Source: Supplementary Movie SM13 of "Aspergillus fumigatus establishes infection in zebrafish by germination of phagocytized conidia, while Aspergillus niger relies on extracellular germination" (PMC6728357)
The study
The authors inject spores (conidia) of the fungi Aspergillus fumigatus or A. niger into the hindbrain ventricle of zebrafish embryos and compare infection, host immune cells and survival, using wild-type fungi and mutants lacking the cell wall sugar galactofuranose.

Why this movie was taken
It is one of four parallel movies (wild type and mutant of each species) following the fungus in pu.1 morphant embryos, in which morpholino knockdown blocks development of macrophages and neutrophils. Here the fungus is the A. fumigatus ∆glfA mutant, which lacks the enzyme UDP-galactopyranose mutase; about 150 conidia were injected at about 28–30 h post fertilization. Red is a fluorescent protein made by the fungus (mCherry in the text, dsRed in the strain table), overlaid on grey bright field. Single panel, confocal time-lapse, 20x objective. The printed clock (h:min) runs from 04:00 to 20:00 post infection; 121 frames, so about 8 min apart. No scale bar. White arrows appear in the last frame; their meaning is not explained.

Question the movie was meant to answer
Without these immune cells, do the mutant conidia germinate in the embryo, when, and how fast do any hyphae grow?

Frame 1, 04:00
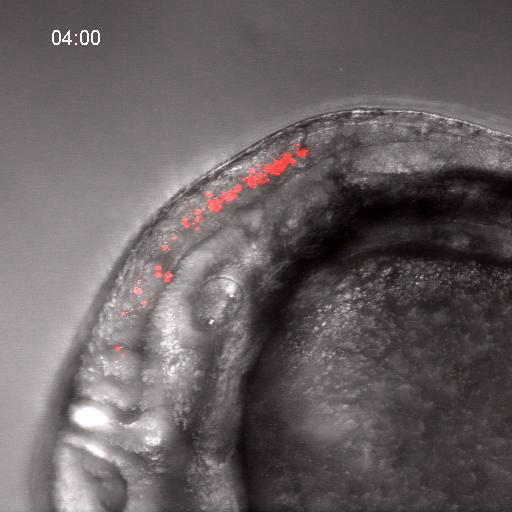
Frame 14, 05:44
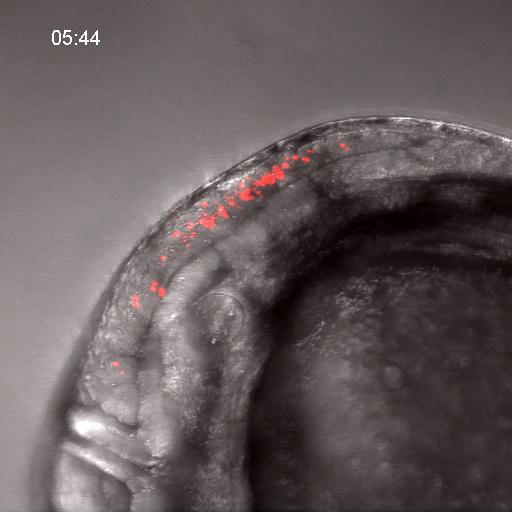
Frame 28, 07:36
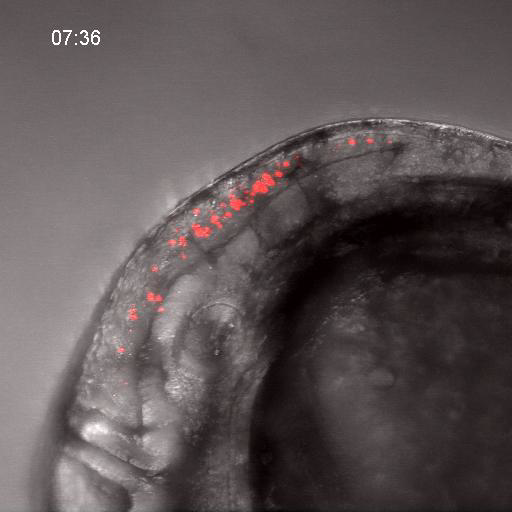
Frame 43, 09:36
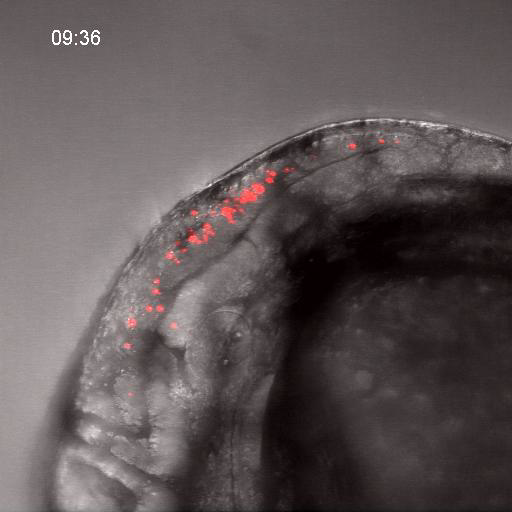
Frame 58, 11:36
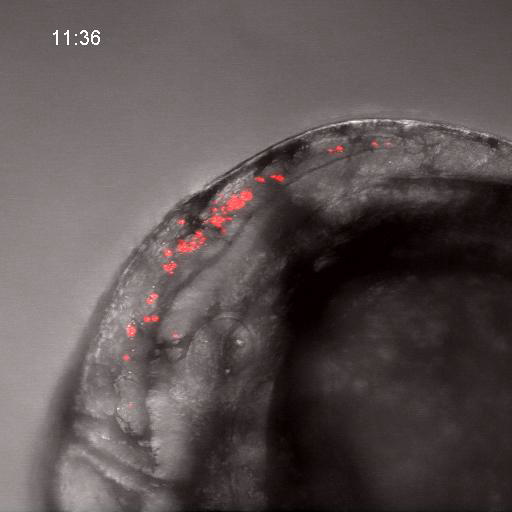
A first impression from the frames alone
Single conidia leave the row one after another, follow the same rearward track and come to rest close together. Seen: from about 04:48-05:20 individual labelled spores move past the rear limit of the row. Others follow the same path after 06:00 and from about 08:45, and the last reaches the spore ahead near 10:08. All then stop and shift headward with the embryo. Known: conidia are not motile, and published central-canal flow is micrometres per second, which would carry free spores much faster than a run of about an ear's width per hour. Inference: a few phagocytes that escaped the pu.1 knockdown could carry them, spores could stick and slip along the canal wall, or cilia could roll them into a narrowing that acts as a trap. Carriage would mean the 'phagocyte-free' embryo is not fully free of them and that spores can spread before germinating. One embryo with no carrier label cannot decide.

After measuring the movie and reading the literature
Spores creep rearward before germinating, carrier unknown
In one of four zebrafish embryos treated to lack phagocytes, three fungal spore spots left the main group in turn and crept tailward at roughly 30-50 micrometres per hour before slowing and staying put, but nothing in the movie shows what moved them.

What cannot be tested comes first: no carrier, bead, dead-spore or phagocyte label exists in this embryo, and the long runs appear in 1 of 4 morphant movies. The cause stays open.

The movement itself is real. Three spots leave the rear of the spore row in turn, at about 04:20, 06:10 and 08:45, and pass tailward along almost the same path. Tissue there moves the other way, headward, so drift cannot make the runs. Raw advances are 97, 64 and 56 um; relative to tissue about 140, 84 and 70 um, with early speeds of roughly 30-50 um/h that fall to almost nothing. Spores left at the row end stay put in the same tissue frame. The third spot joins the second at 10:08-10:16, as the first reader said. Some details need softening: the first spot is probably more than one spore, slipped back once and jumped once, and rested some 55 um behind the other pair.

The runs lie between two converging bright-field lines, which I read as the rear taper of the hindbrain ventricle. Shared path, slowing and resting zone in 3 of 3 runs mildly favour passive transport of loosely attached spores. Published flow in the adjoining canal is about 4.8 um/s, several hundred times faster, so continuous floating is excluded; stick-and-slip between 8 min frames is not. Residual phagocytes remain a serious rival. One spore cluster in SM8, where macrophages are present, moves at a comparable pace, and I found no check that this morphant was phagocyte-free. Absence from the other morphants fits an incomplete knockdown at least as well as passive transport.

SM12 shows no runs, SM10 one short separation, and SM11 starts with a chain already at the rear, so it cannot be judged.

The paper does not describe the transport; the SM13 legend concerns germination and growth. Fig. 6A appears to be this embryo, and its boxed example hypha lies in the displaced rear group, which suggests that a displaced spore was alive and germinated there. I matched this by position, not by tracking one spot to germination.

Rearward CSF transport of beads and phagocyte-independent fungal spread through blood are known. The searches found no report of conidia creeping along the ventricle. What is left as new is a slow serial displacement in one embryo: modest interest. Beads with dead conidia, labelled phagocytes and imaging every 10-30 s would decide.

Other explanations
1. Residual phagocytes carrying spores, about 33%. For: in SM8, with labelled macrophages, a spore cluster moves about 75 px within roughly an hour (about 90 um/h if the scale is the same; one cluster, y-projection, no drift correction), so the SM13 speed is within cell range; no knockdown check for this embryo was found in the passages read; A's uneven motion; one-embryo occurrence fits incomplete knockdown. Against: 3 of 3 runs share path and resting zone and none returns to the row; in SM8-SM9 spores become clustered rather than dispersed.
2. Carriage by moving tissue, a non-phagocyte cell (pigment or crest cell), or the Reissner fibre, about 14%. For: shared profile; pigment spreads dorsally in the same hours. Against: bright-field tissue along the path moves headward. Not tested: pigment cells were not tracked individually; the fibre was not imaged, and its movement rate was not found in the searches.
3. Drift, roll or focus artefact, about 3%. Against: opposite tissue drift, stationary row-end spores, individually resolved tracks. Focus change may explain dim spots, not a 56-97 um raw displacement.
4. Germ-tube growth or budding: rejected. Gaps open between separate spots hours before the ~14 h germination plotted in Fig. 6B.

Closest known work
Nearest opened: PMC6989091 (passages). At 30 hpf, CSF flows from the front ventricles to the central canal entrance; in the canal it is two-way at about 4.8 um/s, and cilia move 20 nm beads along it within 2 h. Same: rearward transport of inert particles. Differs: much smaller particles, hundreds of times faster, measured in the canal.
PMC7447064 (opened, passages): Candida albicans yeast spreads both in phagocytes and independently of them. Differs: by blood and endothelium.
PMC6728357 (source, opened in passages): attributes spore movement to macrophages, in non-morphants.
PMC6746390 (not opened; search result only): conidia shuttled from neutrophils to macrophages; leukocytes required.
PMC10617989 (not opened; search result only): Reissner fibre in the central canal; no spores mentioned.
Left as new: slow serial rearward displacement of ungerminated conidia in one pu.1 morphant, cause unknown.

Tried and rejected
Whole-embryo drift as the cause (opposite sign). A first nearest-neighbour tracker jumped between spots and was discarded for guided tracking; guides came from the threshold spot list and, for D, the raw kymograph, so the tracks are not fully blind. Speed as a phagocyte test: not decisive. Continuous free flow: rejected on speed. Searches on spore spread and phagocyte-free dissemination returned no report of this movement; that is not proof of absence. Tracking a displaced spot by computer to its germination was not done.

